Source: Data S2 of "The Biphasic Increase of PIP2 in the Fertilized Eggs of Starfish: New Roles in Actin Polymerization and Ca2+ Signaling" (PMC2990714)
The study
The authors inject starfish eggs with a fluorescent protein that binds PIP2, a lipid enriched at the plasma membrane, and use it to follow or, at higher doses, to block PIP2 at fertilization. They also image calcium and actin filaments.

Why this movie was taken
It is a time-lapse of the egg surface during fertilization, in an intact egg whose outer coats were not removed. A mature egg, apparently Astropecten aranciacus (eggs about 300 µm across), was injected with RFP-PH, the PIP2-binding PH domain of PLC-δ1 fused to a red fluorescent protein. Left: RFP-PH fluorescence, confocal, in grey; brighter means more probe. Right: the matching bright-field view. The caption speaks of superimposed images, but the first and last frames show the two views side by side. Only part of the egg is in view. The probe dose, time interval, total duration and scale are not given for this movie, and no clock or scale bar is visible in those two frames.

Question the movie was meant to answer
Do the distribution of the PIP2 probe and the shape of the egg surface and its surroundings change during fertilization, and if so, how, where and when?

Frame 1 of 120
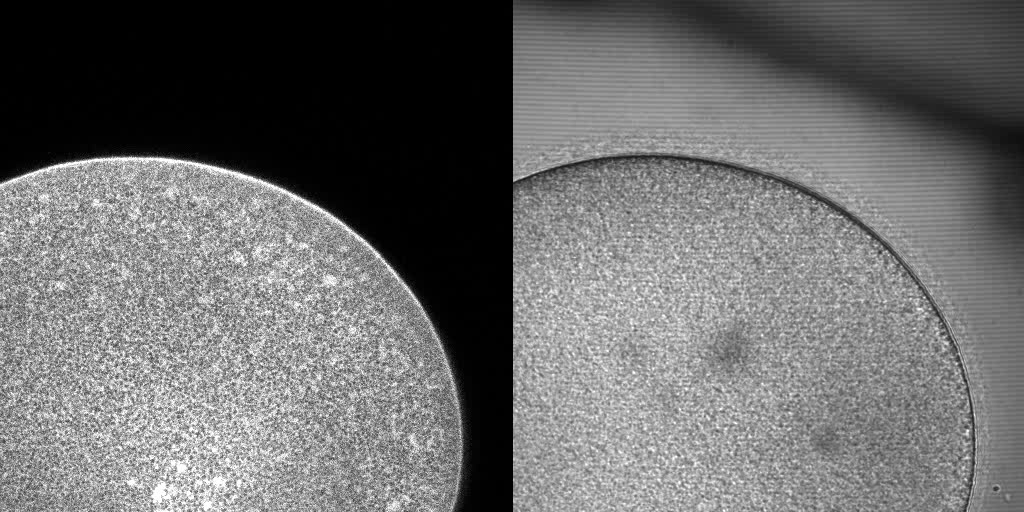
The egg is holding its PIP2 store at a quiet surface, before any visible response to sperm. RFP-PH binds the PIP2 headgroup on the inner leaflet of the plasma membrane, and it forms a thin, continuous rim around the exposed part of the egg, with no gap or patch that would mark a sperm site. Much of the probe also lies in the cytoplasm, probably as an unbound pool weaving between yolk granules and other organelles that exclude it. The brighter deep clusters may be probe on internal membranes or aggregates.

In bright field the egg outline is smooth and the vitelline coat lies too close to the membrane to be told apart. The faint grainy halo outside is probably the jelly coat; no sperm can be identified.

In starfish eggs generally, sperm contact leads phospholipase C to cleave PIP2 into IP3 and diacylglycerol. IP3 releases calcium in a wave across the egg, cortical granules fuse with the plasma membrane, and their contents lift the vitelline coat into a fertilization envelope, while cortical actin reorganizes. The movie tests whether surface PIP2 falls, rises or redistributes along the way. Because this PH domain also binds IP3, and exocytosis adds and folds membrane, rim brightness alone will not measure PIP2.

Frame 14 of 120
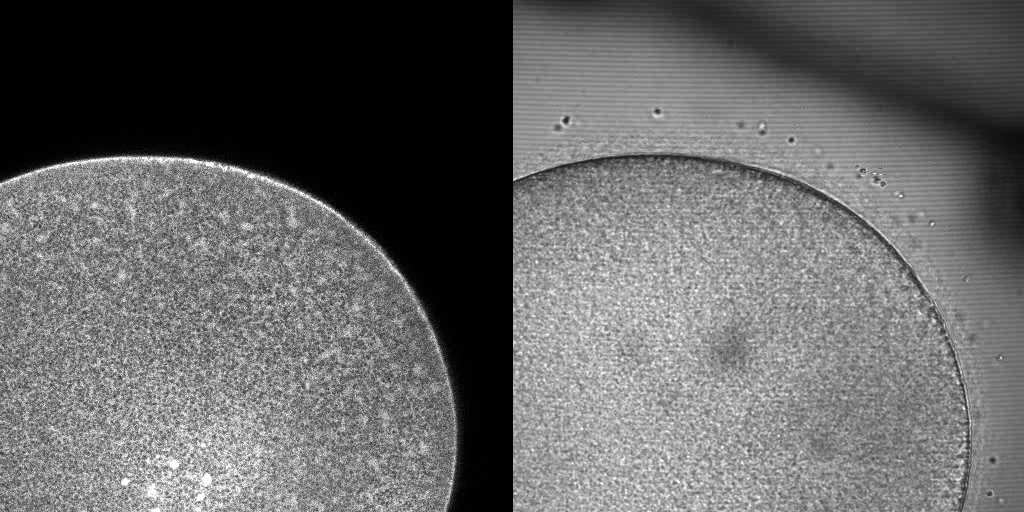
The egg has met sperm, and its cortex is now starting to respond. From frame 2 onward, small dark bodies, very probably sperm heads, gather in an arc a little way outside the egg. They probably mark the outer edge of the jelly, so the coat seems thicker than the grainy halo I took for it earlier. In starfish the sperm reacts on contact with the jelly and sends a process nearly 20 µm long to the egg while its head is still outside (PMC2570615); no process is resolved here, so the fusing sperm cannot be named.

The RFP-PH rim stays smooth through frame 13, but at frame 14 it is uneven and beaded along the upper and upper-right surface, where the bright-field outline also loses its clean edge. Cortical granules are probably beginning to fuse there, folding and adding membrane, after an unseen calcium rise. The upper-right surface also bulges outward by about 2% of the egg's radius while the right flank draws in by about 1%, so the egg is changing shape and not just drifting. The cortex may have softened there, or contraction elsewhere may be pushing cytoplasm toward it. The rim shows no clear local loss of PIP2, and no distinct envelope has lifted.

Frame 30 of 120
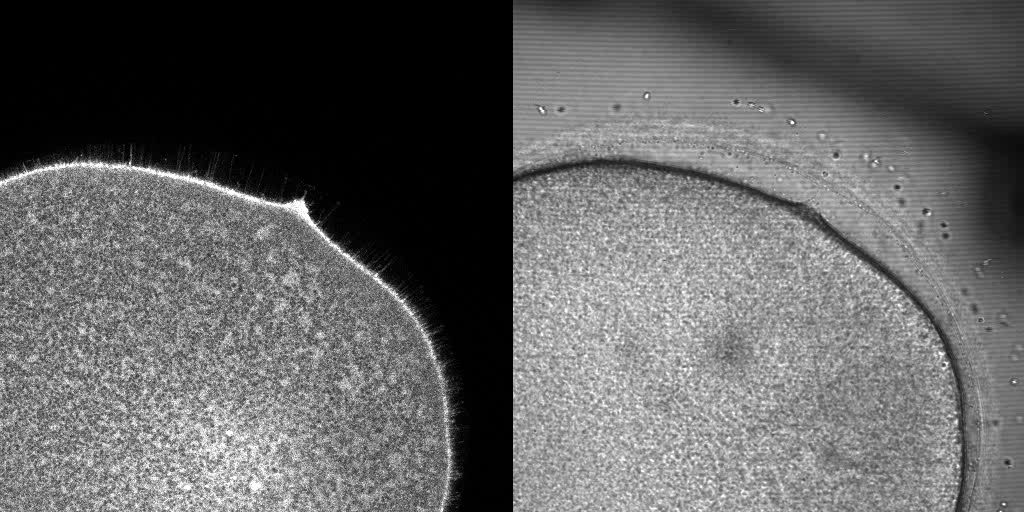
The egg has raised its fertilization envelope, drawn its surface inward and begun what is very probably a fertilization cone. By frame 18 the vitelline coat is peeling off, most clearly at the upper right, where the egg still bulges. Cortical granule contents probably lift it by drawing in water, which supports the exocytosis I inferred at frame 14. Then the bulge reverses: between frames 18 and 30 the surface on either side of the cone sinks by up to about 8% of the egg's radius, more than the envelope rises there. Much of the early gap near the cone therefore comes from the egg receding, probably by cortical contraction, whereas on the right flank the rising envelope does more.

The egg extends fine RFP-PH-lined spikes into the gap, short at frame 18 and much longer by frame 30, probably microvilli elongated by actin growth and perhaps still tethered to the envelope. The cone appears at frame 23 as a small bump and is pointed by frame 30. It stands out at first mainly because the surface around it sinks while this spot holds back, as if still attached to the coat. A small round body, perhaps the fertilizing sperm, sits just outside the envelope above it.

Surface-associated RFP-PH roughly doubles from frame 9, although the cytoplasm dims, and the cone is brightest. PIP2 may be rising, but added membrane and tight folding could also explain this; no local loss is visible.

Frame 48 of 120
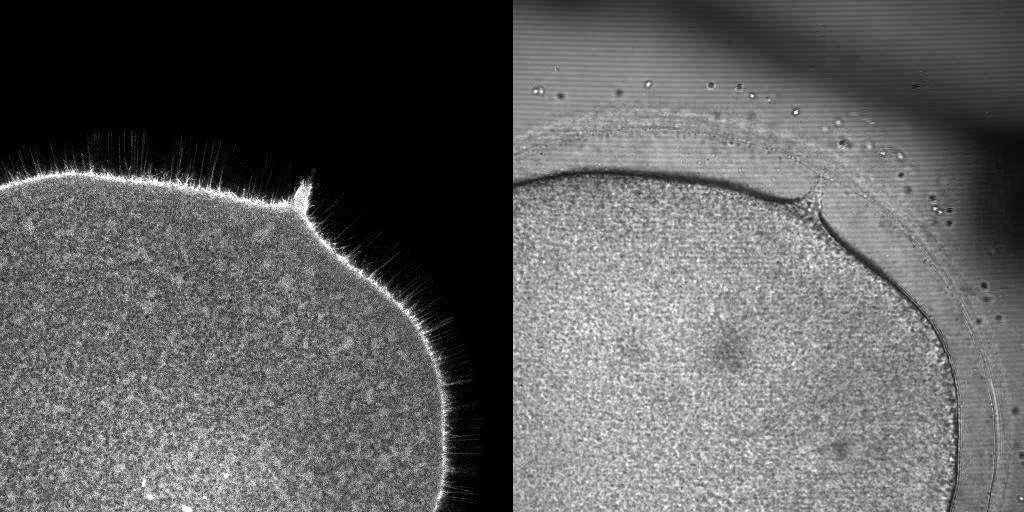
The egg is now joined to its rising envelope through the fertilization cone. From frame 31, fine strands run from the cone tip to the envelope, and the cone extends outward as the envelope rises. By frames 44 to 48 the envelope dips slightly at this contact, so the two are probably pulling on each other, although actin growth may also push the cone. In this starfish the membrane at the sperm site can stay attached to the vitelline layer after it has separated elsewhere (PMC2570615). The round body above the cone is no longer distinct from frame 31; it could be a sperm being drawn in, but its path is not resolved.

The envelope moves outward, most clearly on the right flank, and the outer sperm shift outward too, probably carried on jelly pushed ahead of it. The egg surface recedes a little more until frame 35, then holds. The RFP-PH-lined spikes lengthen with the gap, and many now reach the envelope, strengthening the case for tethers.

The cone's translucent, meshlike look suggests cytoplasm largely free of yolk, and the surface beside it is concave. The rim turns from a solid band into a ragged fringe, and surface-associated RFP-PH rises further while the cytoplasm dims. Bleaching alone would not raise the surface signal, but extra folded membrane could, so a PIP2 rise remains unproven.

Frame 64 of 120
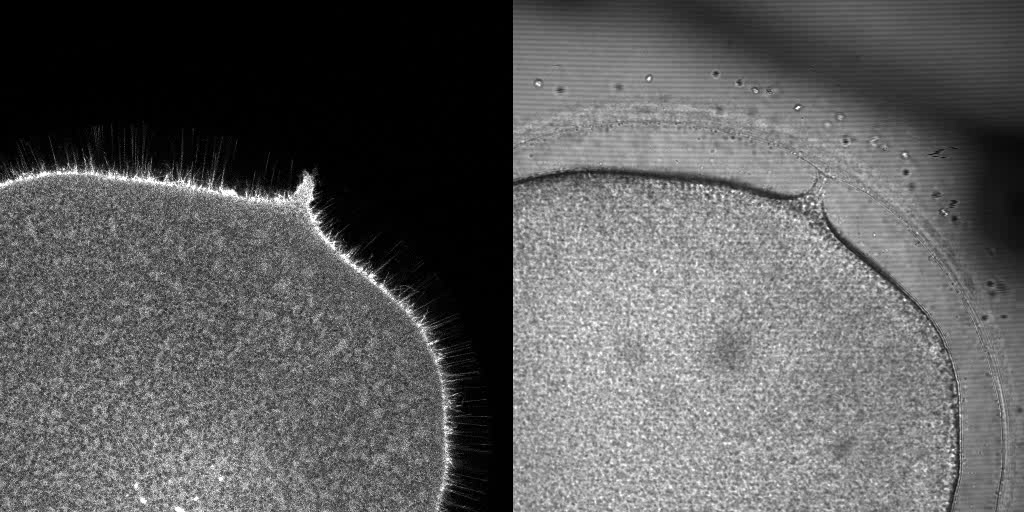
The egg surface is reshaping more slowly, but the fertilization cone now visibly holds the envelope back. The envelope keeps moving outward at a reduced pace, perhaps as osmotic swelling slows or its wall hardens. Where the cone's strands meet it, the envelope lags and is drawn into an inward dip, so the attachment probably carries tension. The strands could be cone filaments, unseparated membrane or part of a sperm, so sperm entry remains unproven.

The cone becomes only slightly taller, while its base broadens and its tip becomes blunter. The egg surface beside the cone and along the right flank moves back out by about 1% of the egg's radius, so its earlier recession is briefly reversed.

The long RFP-PH-lined spikes persist, and a denser nap of short projections thickens the fringe at their bases, especially beside the cone and along the right shoulder. The egg is probably still storing added granule membrane in actin-supported microvilli. A few spikes on the shoulder now look bent, which suggests that not all are held taut by envelope tethers. The surface-associated RFP-PH signal holds its raised level, with no sign of PIP2 depletion.

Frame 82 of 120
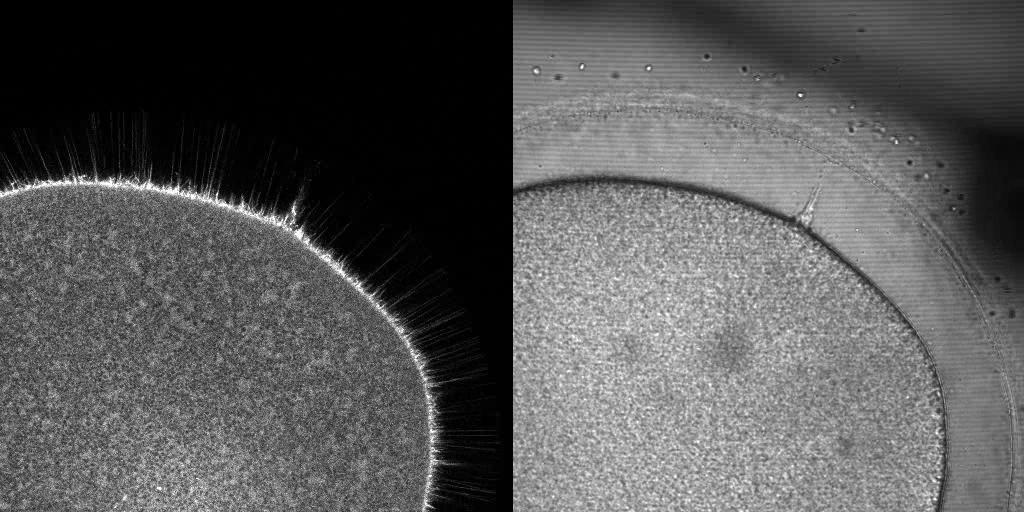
The egg has lost its visible hold on the envelope, and its fertilization cone is collapsing. Through frame 73 the egg recedes while the cone tip stays put, so the cone is stretched and the envelope is drawn into a deeper dip above it. In the next image, at frame 77, the cone is no longer joined to the envelope in view: the dip is almost gone, the cone has dropped back, and the concave flanks have straightened. This looks like recoil after a tether parts. In this starfish, such detachment is followed by the sperm head passing into the egg (PMC2570615), but no sperm entry is resolved here.

The right shoulder also moves inward by about 3% of the egg's radius, the cytoplasm shifts away from the cone, and the envelope steps outward all round. Release could let both relax, or these two images may be further apart in time than their neighbours. By frame 82 the outline is nearly evenly convex, with a thin RFP-PH-lined strand on a small base, probably as cortical tension draws the cone's cytoplasm back.

The spikes lengthen as the gap widens and stand straight where some had bent, favouring tension on envelope tethers. The RFP-PH fringe persists, giving no evidence of lasting PIP2 loss; the cone's weaker signal mainly follows its shrinking membrane.

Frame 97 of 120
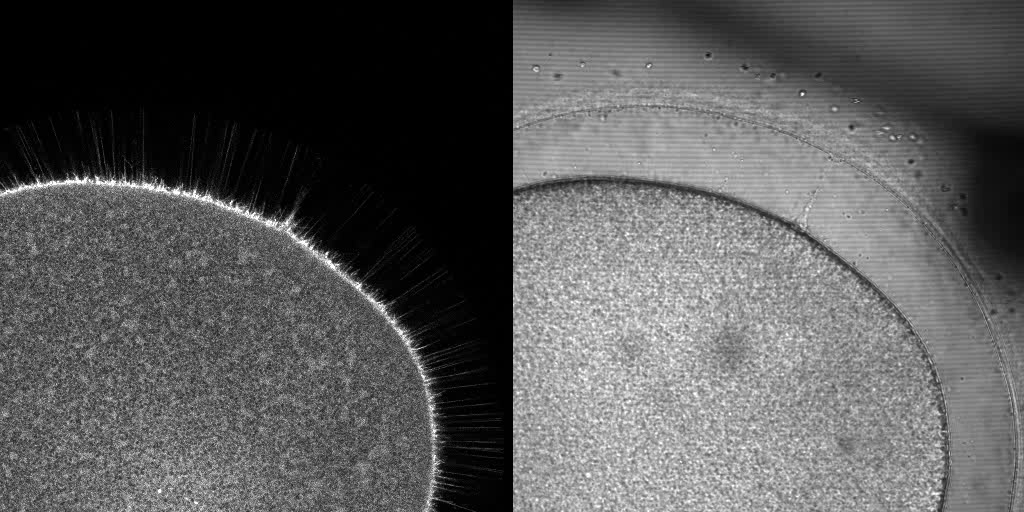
The egg is finishing the withdrawal of its fertilization cone and settling into a steadier post-fertilization surface. The remnant is still a tented base with a strand at frames 87 and 92. By frame 97 it is slimmer and barely visible in bright field, probably because its cytoplasm has drained back and mostly membrane and actin remain. A small tuft stays on the envelope above it, and a very faint trace may still run between them, but the envelope is no longer drawn inward there, so the strand carries little pull. The shallow corner at the cone's base more likely reflects slow rounding of the cortex. No sperm is resolved entering there.

The egg's recession has slowed greatly; its surface creeps inward near the former cone and hardly moves on the right flank. The envelope moves only slightly outward and looks thinner and sharper, perhaps from stretching or hardening, though focus could contribute.

The long spikes persist and lengthen slightly more with the gap. Many look broken along their length, which fits straight, thin projections passing in and out of the optical plane better than retraction. The RFP-PH fringe remains bright and continuous, without evident PIP2 loss at the cone site.

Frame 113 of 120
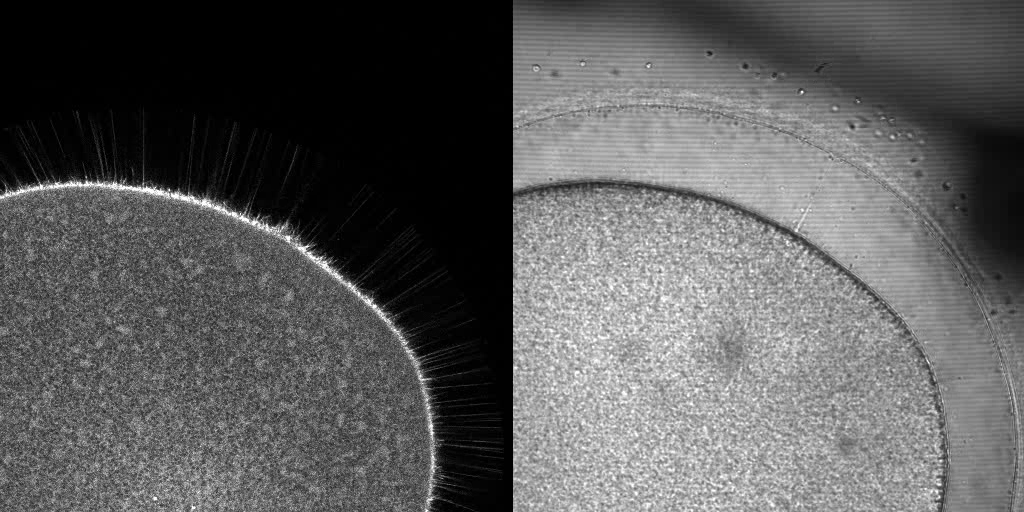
The egg has now drawn its fertilization cone almost completely back into the general cortex. The tented base shrinks first, between frames 97 and 104, and the surface corner there nearly disappears. By frame 113 only a tuft of short RFP-PH-lined projections marks the site. The cone's actin core has probably been dismantled and its membrane absorbed into microvilli. A fine strand remains in bright field, but the surface beneath it is no longer tented. No sperm is resolved entering.

The envelope holds its position, suggesting swelling has stopped or the coat has stiffened. The egg itself moves slowly inward from the envelope along the whole visible surface, by 1 to 2% of its radius. Its cytoplasm shifts the same way at nearly the same pace, so the egg is probably drifting inside the envelope, with any contraction small.

The long spikes keep much the same outer positions, remain straight and span the slightly wider gap, as expected if they are anchored at the envelope. The continuous RFP-PH rim keeps its raised signal and still gives no evidence of PIP2 depletion, including at the former cone.

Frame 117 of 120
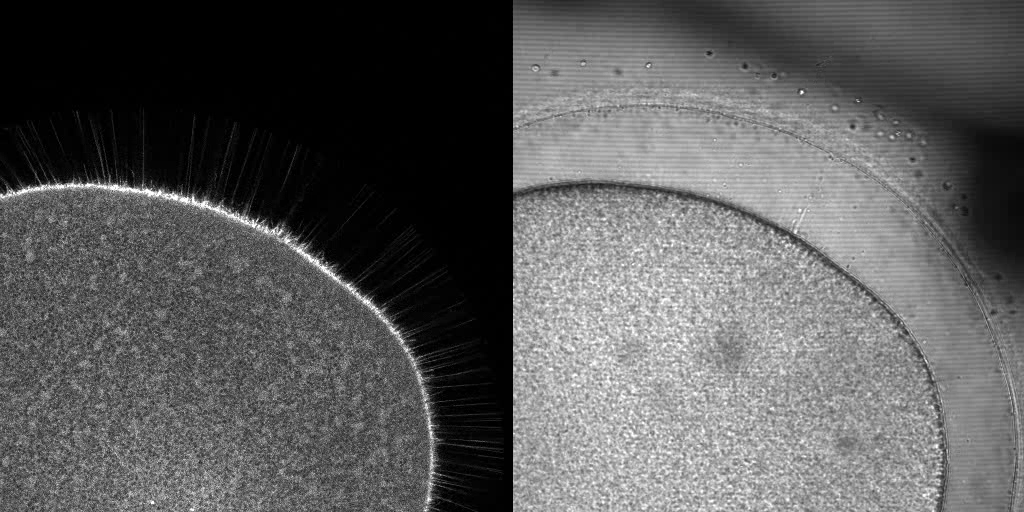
The egg has largely completed its surface response and is only moving slightly inside a stationary envelope. Its surface recedes a little further, most between the former cone site and the right shoulder and least on the lower right flank. This continues the slow recession of the preceding frames. The cytoplasm, from the cortex to deep in the egg, moves in the same direction by a similar amount, so drift of the whole egg away from the upper-right envelope explains most of it; a local cortical contraction is not needed. In starfish oocytes, contraction waves that flatten the cortex accompany the meiotic divisions (PMC5636809), but nothing here marks one.

The long RFP-PH-lined spikes keep nearly the same outer positions while the membrane at their bases recedes, which favours anchorage to the envelope or to material beneath it.

The cone site still carries a tuft of short projections beneath a faint strand, with no renewed cone and no sperm resolved. RFP-PH remains continuous along the receding surface, so this movement brings no evident PIP2 loss.

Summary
The starfish egg converts sperm contact into a rebuilt surface, probably through PIP2 cleavage, calcium release and cortical granule exocytosis, although the movie shows neither calcium nor IP3. At frame 1, RFP-PH forms a thin, smooth rim. Probable sperm gather around the jelly from frame 2. At frame 14 the rim is beaded and the upper right bulges outward. By frame 18 the vitelline coat peels off; the bulge then sinks inward as the fertilization envelope rises, so contraction of the egg and probable osmotic swelling both open the gap.

The egg extends RFP-PH-lined spikes, probably actin-filled microvilli, across the widening space. A probable fertilization cone appears at frame 23, is joined to the envelope by fine strands from frame 31, and is tall by frames 48 to 73 while the envelope dips above it. At frame 77 the join is lost and the cone collapses, leaving only a tuft by frame 113. The envelope then stops rising, while the egg drifts slightly inside it.

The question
Yes, both change. The rim goes from smooth (frames 1 to 13) to beaded (14), thick and spiky (30), then a ragged fringe with long spikes (48 to 117). Surface-associated RFP-PH roughly doubles between frames 9 and 30, rises further by frame 48, mostly over the top, and stays raised, although the cytoplasm dims throughout. Probe is strong in the cone while it stands. The surface bulges, sinks, forms a cone and rounds up, as the envelope rises (18 to 97). The changes extend around the visible surface, with the cone in one place.

No loss of rim signal is evident, but a brief or local dip could be missed. Bleaching cannot explain the rise, but membrane folding, added granule membrane and IP3 binding prevent reading it as PIP2 amount; the brightest rim is also clipped by the display. The movie holds only 30 different images, each usually repeated for several frames, so order is secure but rates are not.

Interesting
First, the long spikes may tether the egg to its envelope. They lengthen as the gap widens, and late on their outer parts stay put while their bases recede. I am moderately confident; cutting spikes with a laser, or removing the envelope, should show whether they recoil. Actin inhibitors added after elevation would test what supports them.

Second, the cone is probably pulled as well as pushed. The envelope is drawn in where the strands meet it (clearest at frames 58 to 73), and both spring apart at frame 77. Confidence is fairly high, tempered because these images may be further apart in time. In this species the membrane at the sperm site detaches late from the vitelline layer, and the sperm head then enters (PMC2570615). Labelled sperm would show whether the round body above the cone at frames 23 to 30 is that sperm; severing the strands early should flatten the cone.

Third, the egg bulges at the upper right before the cone forms there. The cortex may soften first near the sperm site, but contraction elsewhere could squeeze cytoplasm toward it. Confidence is low, because the sperm's contact point is unseen. Whole-egg imaging of calcium, myosin and surface shape would separate these.

